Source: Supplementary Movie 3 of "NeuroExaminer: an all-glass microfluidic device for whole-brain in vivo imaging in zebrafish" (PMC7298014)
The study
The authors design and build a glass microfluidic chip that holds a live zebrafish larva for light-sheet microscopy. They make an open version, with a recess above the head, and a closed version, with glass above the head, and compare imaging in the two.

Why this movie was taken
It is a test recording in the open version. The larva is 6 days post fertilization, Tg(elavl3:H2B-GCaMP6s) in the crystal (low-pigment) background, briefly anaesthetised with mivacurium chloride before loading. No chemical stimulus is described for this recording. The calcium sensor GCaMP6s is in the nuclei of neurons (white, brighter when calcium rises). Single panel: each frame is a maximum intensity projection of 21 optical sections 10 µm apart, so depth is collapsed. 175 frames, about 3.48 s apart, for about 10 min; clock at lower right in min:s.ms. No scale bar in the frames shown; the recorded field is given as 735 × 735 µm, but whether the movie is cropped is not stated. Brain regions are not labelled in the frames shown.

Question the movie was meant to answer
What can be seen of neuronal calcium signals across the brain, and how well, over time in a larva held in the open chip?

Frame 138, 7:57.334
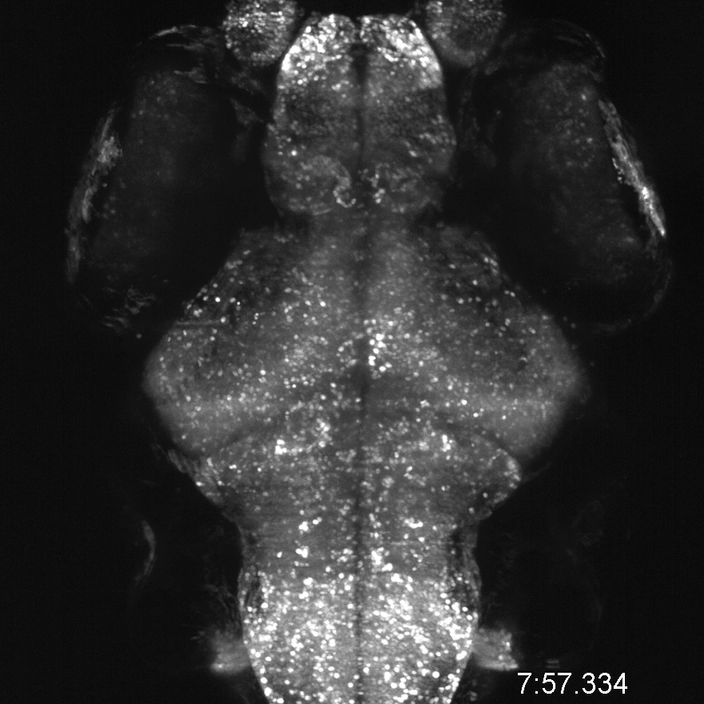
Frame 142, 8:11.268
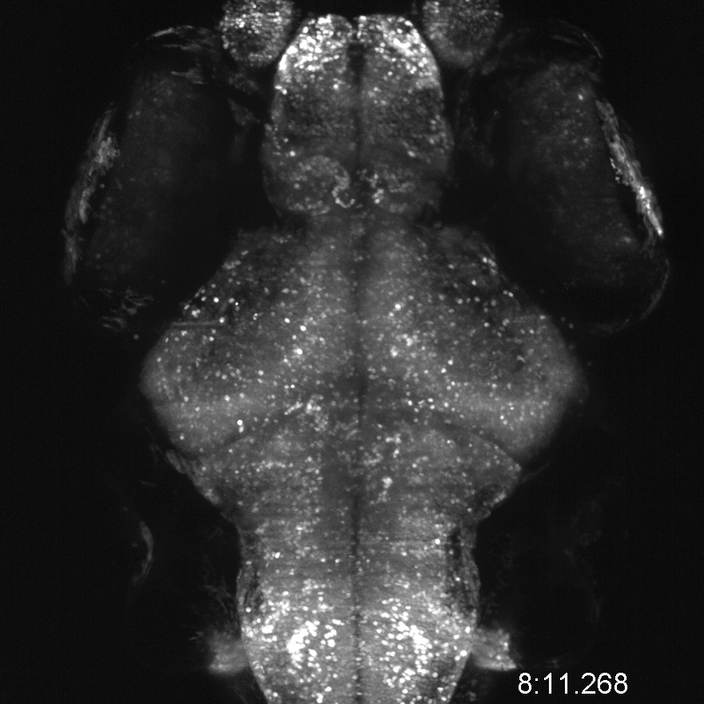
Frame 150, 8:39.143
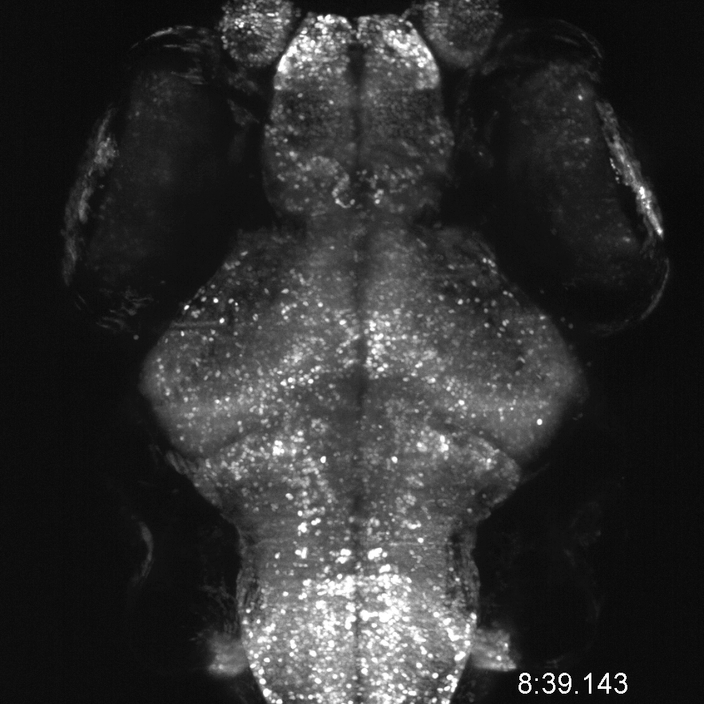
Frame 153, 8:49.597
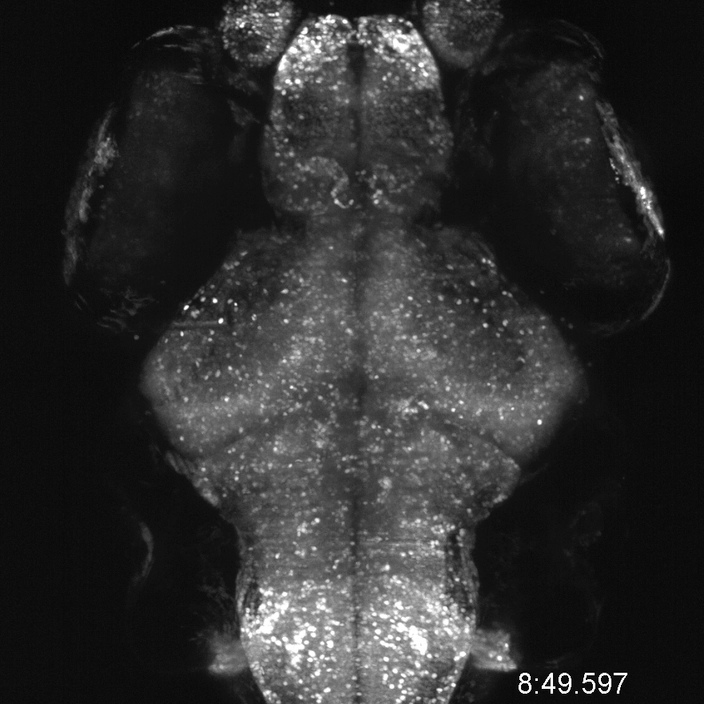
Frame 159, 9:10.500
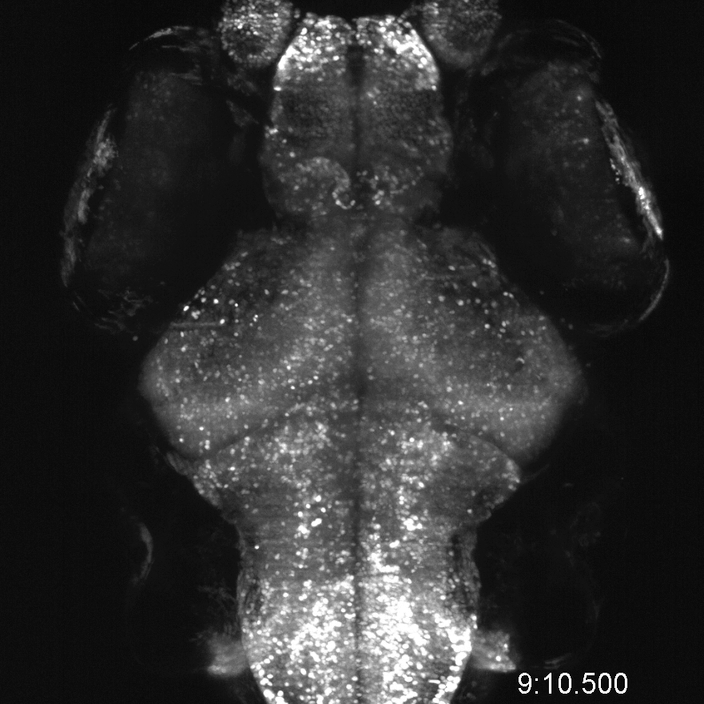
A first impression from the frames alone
A separate lateral caudal hindbrain population switches on as hindbrain-wide bursts collapse. Seen: as medial caudal hindbrain, cerebellar and midbrain neurons dim (8:42 to 8:49 and 10:02 to 10:06), denser lateral groups brighten in place, and by 10:02 they emerge while the medial bands are still bright. At 8:11 paired bands outlast the first burst. This is new brightening, so simple unmasking does not explain it. Inference: the cells could terminate a motor attempt, or carry a refractory, efference-copy or sensory feedback signal. A slower sensor rise in the same drive is a weaker alternative, because these cells keep rising while others fall.

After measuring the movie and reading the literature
Lateral hindbrain cells active between bursts
In zebrafish larvae, paired groups of neurons at the sides of the rear hindbrain are most active as, or after, the rest of the hindbrain falls silent, a pattern that is uneven in this movie but clear in a larva in the closed chip, and that resembles a known swim-suppressing group called L-MO.

What cannot be tested comes first: there is no swim recording, cell marker, atlas registration or manipulation, so what these cells are and whether they end bursts stay inference.

The reader saw something real but stated it too broadly. In this larva, two crescents of caudal hindbrain neurons remain bright or brighten as midline groups fade. The clearest case lies before the window: medial cells peak at frame 24, the crescents jump at 25-26 and last about 20 s, with little image movement. Cells chosen on that event were tested on four later bursts in separate optical planes. They rise later than medial cells on at least one side in three of four bursts; counting sides, five of eight mean traces peak later. The third burst shows no lag, the right side of the first rises with the burst, and the movie ends during the fourth. By the reader's own criterion, some lateral cells here start with the burst and merely outlast it.

A larva in the closed chip is far stronger. Lateral pixels selected on the first half stay antiphase in the second (r -0.76, p 0.0008; 1250 of 1374 pixels negative). In nine of nine bursts, on both sides, the lateral signal is higher after the medial peak than at it. Single planes show the same place. Cells that fall while others rise are not just a slow sensor. A faster closed-chip recording, possibly the same larva, gives six of six lateral peaks after medial peaks, but the statistics hold on the left and mostly fail on the right, and the alternation breaks down at the end.

The best match is L-MO, the lateral medulla oblongata group. Published work describes GABAergic L-MO neurons that suppress swimming and stay active after futile effort, and a preprint reports L-MO anticorrelated with swim vigor and spontaneously oscillatory. A confined larva making failed attempts would fit. Vagal or viscerosensory neurons in similar territory remain possible. The lateral rise coincides with the medial fall at 0.9 s sampling, so order is unresolved.

The source paper does not report this. Figure 2 shows the open larva at quiet times. Supplementary Figure 2 plots a hindbrain cell out of step with a cerebellar cell, but Movie 10 shows it lies just behind the cerebellum, not in the crescent. This is an uneven but real observation, repeated elsewhere, and probably an unprompted example of a known off-phase population.

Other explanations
1. Slower sensor rise in a shared drive: about 5% for the closed-chip larva, about 15% for the main movie alone. Against: lateral cells fall while medial cells rise in Movies 5 and 9; in the main movie, medial rises near 11 and 17 give almost no late response but 24 gives a large one (the early and late sets were chosen on event 24, which favours it). For: B and D, where the lateral rise starts with or is simultaneous with the burst.
2. Vagal motor or viscerosensory (gill/respiratory) neurons active when effort stops: about 20%. For: crescent shape and dorsal lateral place (anatomical knowledge). Against: nothing here; not tested.
3. Noradrenergic, area postrema or other sensory-feedback group: about 10%. For: the delay. Against: many cells in an extended crescent. Not tested.
4. Displacement or focal shift: about 2% overall. Against: small shift at 24-25; at most 0.3 px per step in Movie 5. Bursts B, D and E do move, so single B/E values carry this risk.
5. Unmasking, wavelet fusion or display scaling: about 3%. Against: brightening above pre-burst level in separate planes; lateral cells decay between bursts while medial stays low. Raw data would settle it.
6. Chance alignment of slow rhythms: a real concern for the right side of Movie 9 (p 0.20-0.34 in 3 of 4 planes; the circular-shift null minimum is -0.71 against -0.74 observed at 0 um, and exceeds the observed -0.65 at 10 um), not for Movie 5 (p 0.0008).

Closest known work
NEAREST: PMC12889612 (preprint; passages read; figures not viewed): L-MO is anticorrelated with swim vigor and spontaneously oscillatory with a consistent phase to swim initiation. Same: lateral medulla, off phase, unprompted rhythm. Differs: swim recording in a visual task.
PMC12265949 (passages read): futile swims drive noradrenergic neurons, astroglia and then motor-inhibitory GABAergic L-MO neurons; stimulating noradrenergic neurons gives fast excitation then delayed inhibition of motor circuits, with sustained L-MO activity. Same: lateral medulla active after effort while motor areas are quiet. Differs: evoked and with behaviour.
PMC13104814 (passages read): 'struggle then pause' swimming, low oxygen and noradrenergic neurons; no L-MO passage found.
PMC6134141 (passage read): hindbrain clusters correlated with a visual stimulus; not this.
The original L-MO paper they cite was not found in the searches and not read.
LEFT AS NEW: only the setting, untrained larvae in a glass chip with no task, and cycles of about 20-50 s.

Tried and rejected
Projection-only nuclei: most late-A nuclei did not peak late in B-D, so planes were used. Motion measured and rejected as cause of the 24-25 rise. Region-mean traces in Movie 9 missed the alternation; voxel lag maps found it. Half-rise timing, run because the reader's own refutation criterion asks for it: met in part (B right, D), not met in B left, C, E. Phase-randomised nulls: pass in Movie 5, pass on the left and largely fail on the right in Movie 9. Movie 9 also has 22-60 anticorrelated pixels per plane outside the caudal area, so the off phase is not unique to it. Whether lateral leads medial: not resolved. Whether Supplementary Fig. 2d is a crescent cell: no. Searches for a vagal or ventilatory antiphase group found no close match.

